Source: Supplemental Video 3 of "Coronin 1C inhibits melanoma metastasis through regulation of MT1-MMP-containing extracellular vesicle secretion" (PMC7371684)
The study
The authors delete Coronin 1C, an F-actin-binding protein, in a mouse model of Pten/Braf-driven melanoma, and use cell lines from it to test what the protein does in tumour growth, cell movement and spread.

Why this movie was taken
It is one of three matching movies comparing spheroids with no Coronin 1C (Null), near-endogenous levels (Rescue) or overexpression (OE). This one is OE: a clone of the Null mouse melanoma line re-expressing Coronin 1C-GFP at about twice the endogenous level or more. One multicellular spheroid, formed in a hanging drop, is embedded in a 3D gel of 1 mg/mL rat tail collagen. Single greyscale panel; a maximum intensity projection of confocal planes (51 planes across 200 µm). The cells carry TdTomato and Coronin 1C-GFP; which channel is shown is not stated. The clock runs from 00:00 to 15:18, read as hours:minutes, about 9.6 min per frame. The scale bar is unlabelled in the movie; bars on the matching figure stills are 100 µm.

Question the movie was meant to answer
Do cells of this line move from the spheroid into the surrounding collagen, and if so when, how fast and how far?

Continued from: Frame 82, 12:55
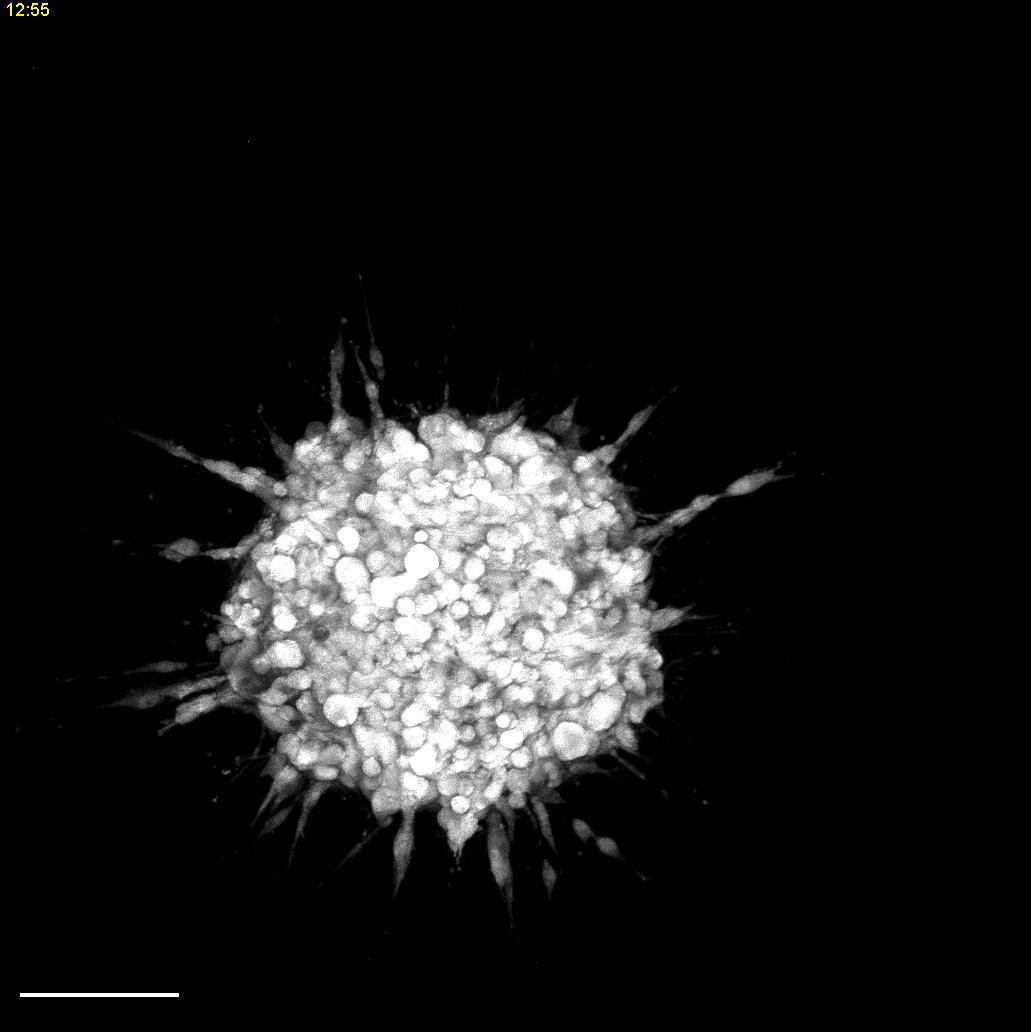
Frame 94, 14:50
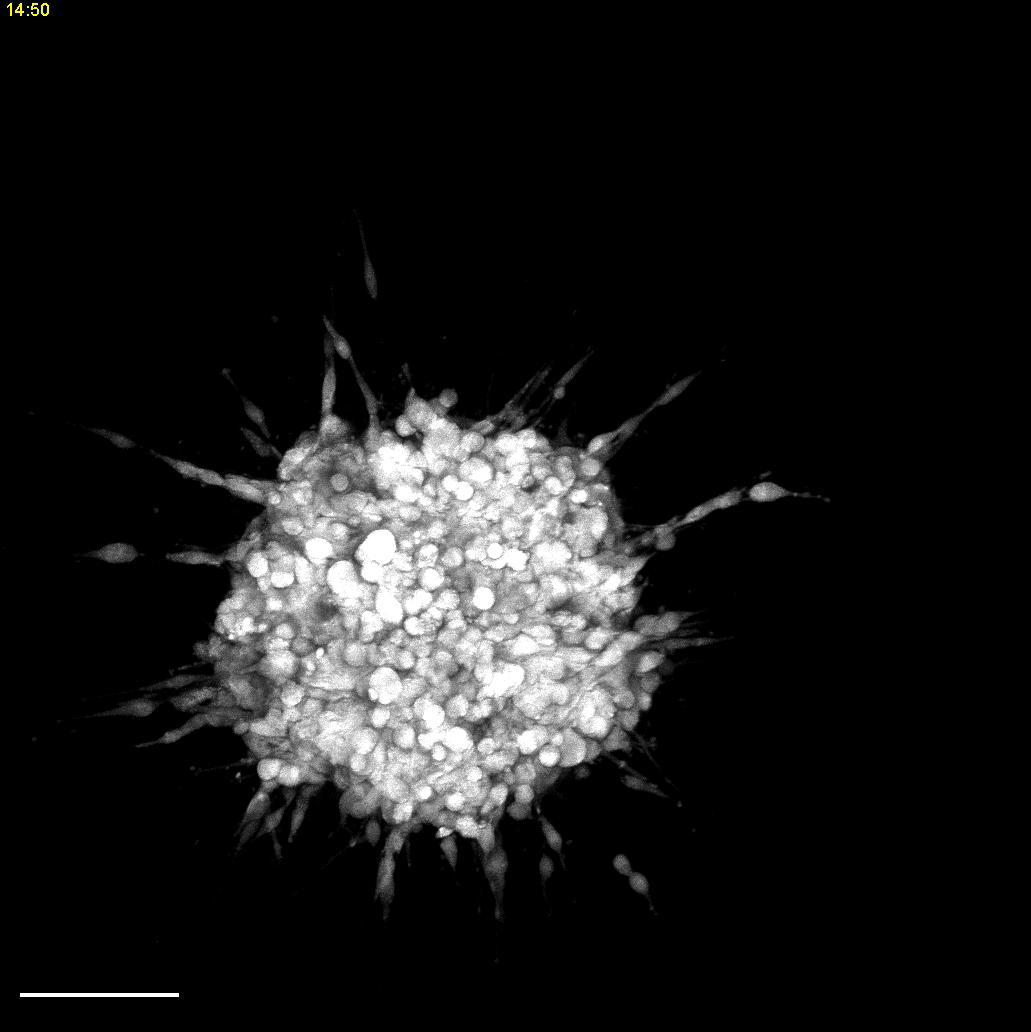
Melanoma cells have now released their rears and migrated free of the spheroid at more than one site. At the top, the faster of the two neighbouring cells extends its process first, its body lagging until about 13:33, then travels about 45 µm. From about 14:11 it appears separate, with no visible tether. The cell beside it follows its own process toward the adjacent column rather than entering the leader's path, so setting out together did not commit the two to one track. On the flank near the first shoulder, another spindle-shaped cell gains about 35 µm relative to the spheroid and, by about 14:40, leaves its follower behind. Below, the pair moves some 30 µm farther out while staying in contact, supporting the detachment suspected at 12:55; the nearby single cell rounds up and gains no ground, so losing the rim is not the same as migrating.

The first shoulder's leader is now joined to its file only by a thin link, so its rear is probably loosening. The opposite file's leader gains less ground, although its tip reaches about 120 µm and its link to the cell behind has become very narrow. New elongated cells emerge beside it and along the flank, so recruitment continues while most cells remain cohesive.

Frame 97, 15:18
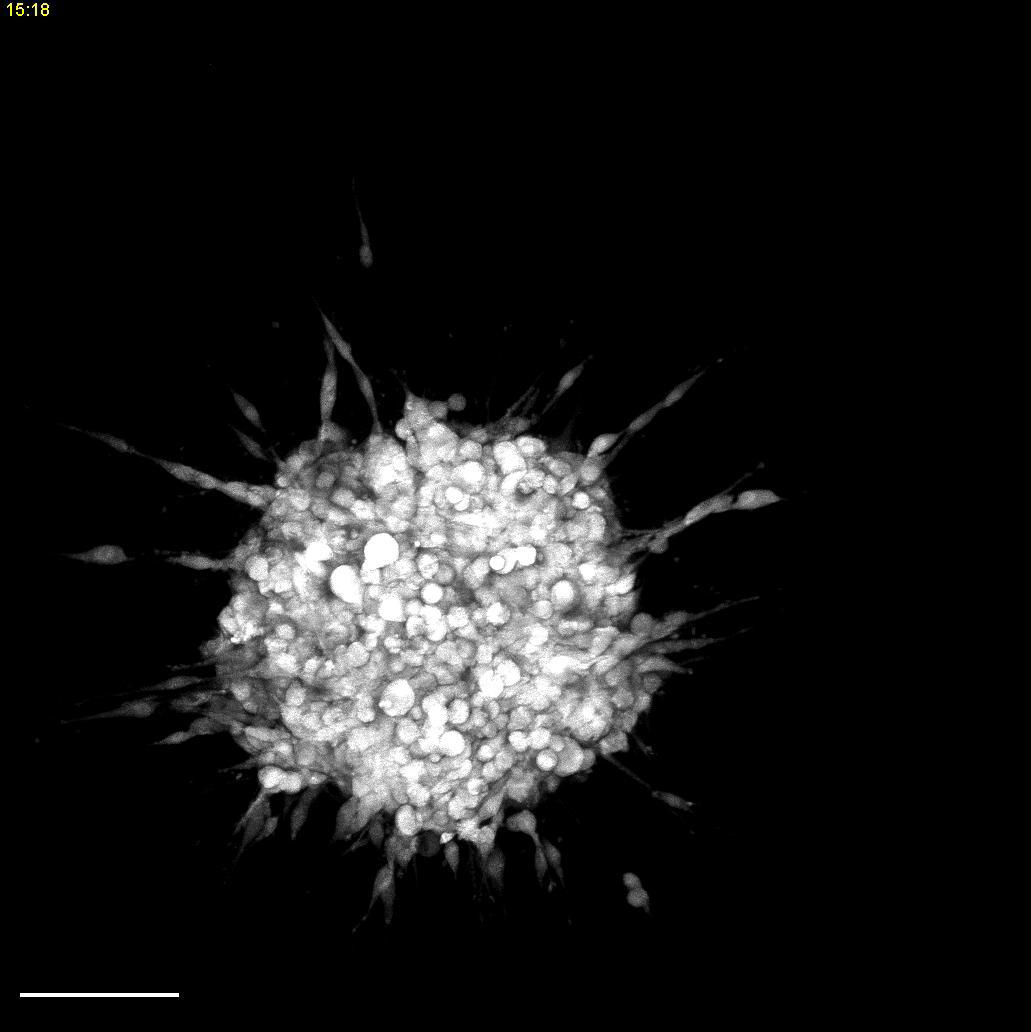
Detached melanoma cells are still migrating as the movie ends, while other cells advance, retreat or are caught up again. The top single cell gains another 15-20 µm in 28 minutes, ending with its body about 110 µm and its tip roughly 155 µm beyond the rim. A thin leading process and a short, rounded rear suggest front traction without neighbours. The free flank cell extends its tip more than its body, so protrusion still leads. On the lower flank, another body travels about 20 µm outward, with a thin strand, its own tether or a neighbour's process, running back to the rim.

Release is neither uniform nor final. The single cell below slips back by roughly 10 µm and is met by a thick process from a rim cell, so it is no longer isolated. The opposite file's leader withdraws its tip by about 25 µm and slips back slightly, while the cell behind it sends a new process of nearly 30 µm off to one side. The detached pair loses its front process and draws together, probably from weakened grip. A right-flank process lengthens by 35-40 µm.

So this OE line invades within hours, but most cells stay cohesive, and one spheroid alone cannot show whether its Coronin 1C level sets that pace.

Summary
The melanoma cells begin as a cohesive spheroid and invade the collagen by extending a thin process, moving the body into it and finally releasing the rear. Actin-driven protrusion, integrin grip and actomyosin contraction probably power these steps, but none was imaged directly. At 00:00 no cell is visibly invading. The first process appears by about 00:57, a body sits just outside the rim at the same shoulder by 01:54, and several sites are active by 03:20. Between 03:59 and 07:10 more bodies emerge, but some cells withdraw, so early entry is reversible. By 09:05–11:00 spindle-shaped bodies sit wholly outside the rim at several sites, mostly still tethered, and overlapping cells at the first shoulder stretch into a file. Cells below the spheroid probably detach from 12:17–12:45, and a top cell separates by about 14:11. At 15:18 single cells, files and a detached pair surround a spheroid that has not clearly enlarged, and one cell that had left is in contact with a rim cell again. Most cells remain cohesive, so rear release, more than protrusion, seems to limit escape.

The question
Yes, cells of this OE line move into the collagen. Probing starts around 01:00, bodies stand outside the rim at several sites by 09:05, and separation is probable from 12:17–12:45 and convincing from 14:11. Taking the bar as 100 µm, the farthest body ends about 110 µm, and its tip about 155 µm, beyond the rim. That cell moves at roughly 35 µm/h after 13:33, in steps, whereas the first shoulder's bodies gain only tens of micrometres over hours. Cells and processes outside the core cover about 4% of its projected area at 06:03, 10% at 11:00 and 19% at the end. The movie answers whether and when clearly (00:00, 03:20, 09:05, 12:55, 15:18), but how fast and far only partly: projection hides depth, the spheroid drifts, and faint tethers may be missed. In the matching movies at about the same clock time, outgrowth is about 24% of core area for Rescue and 165% for Null, with roughly 50 and 150 separate objects (a few in Rescue present from the start) against about 10 here. High Coronin 1C therefore does not go with stronger invasion; the Null spheroid invades far more. Yet these cells probe earlier than Rescue, whose outgrowth barely rises before 06:00, so OE and Rescue are not cleanly ranked. There is one spheroid per line, they differ in size, and their clocks may start at different times after embedding.

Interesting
1. Later cells enter faster: the top cells emerge mostly after 11:38 and one is free by 14:11, whereas at the first shoulder a body stood just outside the rim by 01:54 and no leader drew ahead of its followers until about 10:12. Earlier pulling or proteolysis may have prepared the matrix, or these cells may simply be more motile. Moderately sure of the timing, unsure of the cause. Test with collagen reflection imaging and protease or myosin inhibitors.

2. Leaving the rim is not the same as invading. Below the spheroid, one cell loses its visible link at 12:17, rounds up, gains no ground and is met by a rim cell's process by 15:18, while the top cell that keeps a long leading process travels about 60 µm after 13:33. A sustained front may be what turns release into migration. Fairly sure of the events, less of their meaning. Test by labelling actin and adhesions, and by laser-ablating leading processes.

3. Large round cells, some above 20 µm, stand out on the spheroid surface. The brightest seems to persist from about 05:30 to 15:18, far longer than mitotic rounding usually lasts, so it is more likely a giant, swollen or dying cell. Low confidence, since overlap in the projection could mislead and it is briefly misshapen around 10:00. Test with a nuclear marker, a death dye and individual confocal planes.

